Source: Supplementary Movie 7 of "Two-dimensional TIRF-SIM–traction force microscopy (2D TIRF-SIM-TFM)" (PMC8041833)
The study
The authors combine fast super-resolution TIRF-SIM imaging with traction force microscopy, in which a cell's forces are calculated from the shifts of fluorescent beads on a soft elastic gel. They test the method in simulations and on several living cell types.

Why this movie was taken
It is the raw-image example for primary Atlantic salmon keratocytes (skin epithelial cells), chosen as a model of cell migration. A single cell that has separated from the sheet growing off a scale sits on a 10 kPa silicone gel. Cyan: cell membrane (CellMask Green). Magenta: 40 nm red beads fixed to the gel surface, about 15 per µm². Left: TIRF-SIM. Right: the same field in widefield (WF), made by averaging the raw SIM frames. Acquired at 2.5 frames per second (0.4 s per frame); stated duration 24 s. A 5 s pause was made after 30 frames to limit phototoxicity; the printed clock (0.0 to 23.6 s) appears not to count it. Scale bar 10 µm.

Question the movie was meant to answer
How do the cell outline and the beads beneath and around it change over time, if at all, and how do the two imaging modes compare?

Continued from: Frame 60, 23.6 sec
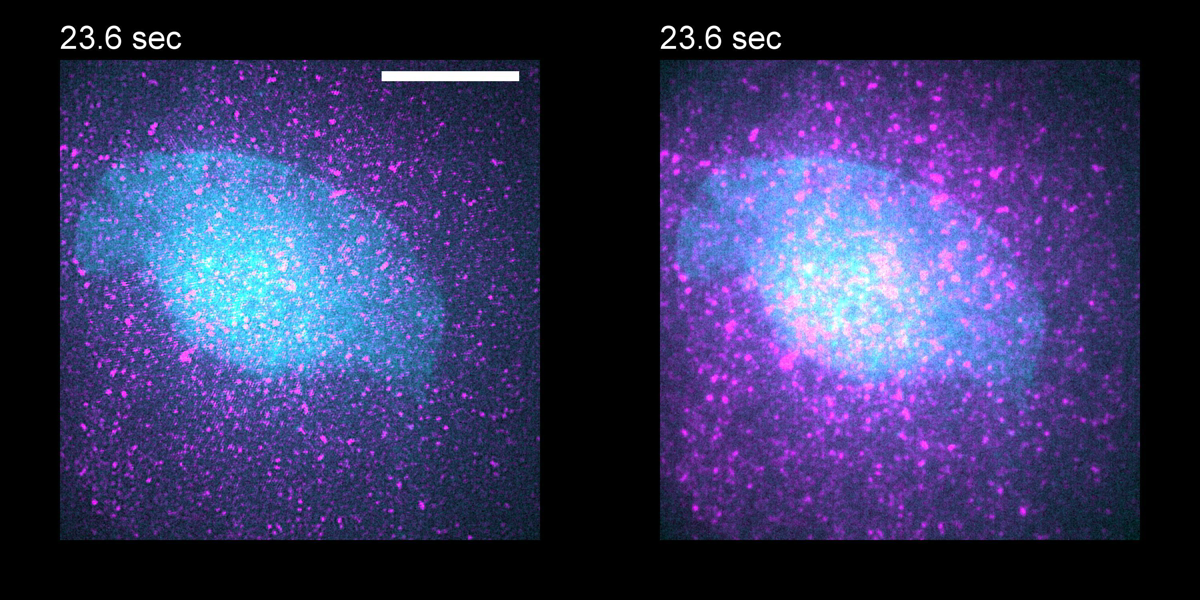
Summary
A fish keratocyte crawls by assembling actin along a broad front while adhesions grip the substrate and myosin contraction helps free the rear; none of these molecules is labelled here. This cell translates with its convex edge leading. Its front advances about 3.3 µm over roughly 28.6 s of real time (23.6 s on the clock plus the 5 s pause), averaging about 7 µm/min. It moves at 8 µm/min before the pause and about 6 to 7 afterward.

The rear releases unevenly. The far-flank wing loses its pointed end in the first 2 s, narrows by 9.6 s, and its visible tip draws in by about 5 µm overall, leaving thin strands on the gel, probably retraction fibres. The broader wing's tip moves about 2 µm.

The gel moves with this. Beads under each wing are pulled inward, toward the body, and beads behind the wings relax outward. This inward pinch fits other work placing the highest keratocyte traction at the lateral rear edges (PMC6396918). As the cell advances, the pulled zones move forward: ground under the front of the narrow wing gains load while ground farther back gives it up.

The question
Both the outline and the beads change. Comparing 0.0, 9.6, 12.0 and 23.6 s shows the front and the body's rear margin advancing and one wing shrinking. Bead shifts are too small and slow to notice while watching, but between 0.0 and 23.6 s they reach about 400 to 500 nm under the wings, in opposite directions on the two sides. Beads beside the body's rear margin move less than about 60 nm and those in the far corners at most about 75 nm, so this is not stage drift. Most shifts build at 10 to 20 nm/s. These are changes since the first frame; the authors' displacement maps of the same recording (Supplementary Movie 8) already show inward displacements of several hundred nanometres at 0.0 s, so the cell was pulling from the start.

TIRF-SIM separates roughly two and a half times as many bead spots as widefield, but adds fine striping. The cell outline looks almost identical in both. Large bead shifts come out much the same in either mode, whereas the authors' fine-grained maps (Supplementary Movie 10) are visibly noisier in widefield, so the gain is mainly for small, local displacements.

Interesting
The cell's long axis rotates by roughly 5 to 8° between 0.0 and 23.6 s as the narrow wing withdraws farther than the broad one. Its gel also unloads first, from about 15 s, while the broad wing eases only at the end. Asymmetric release may be steering the cell. I am fairly sure of the rotation and the order, not the cause. Longer tracking with labelled adhesions and myosin, or local inhibition of contraction at one wing, would test it.

The front of the broader wing changes from a smooth arc at 0.0 s to a flattened shoulder with a dim patch behind it at 21.2 and 23.6 s. Protrusion may be failing there, or ventral membrane lifting. I am moderately sure of the shape change and unsure of the mechanism. Labelled actin plus interference reflection or multi-angle TIRF could separate these.

The front's slowing after the pause is strongest toward the sides, especially the narrow wing, where the front falls to about 2 to 4 µm/min; near the middle it keeps 6 to 8. Turning, loss of grip at that wing or light stress could explain this. My confidence is moderate, because the differences are small. Longer recordings at varied light doses, with edge and bead tracking together, would help.

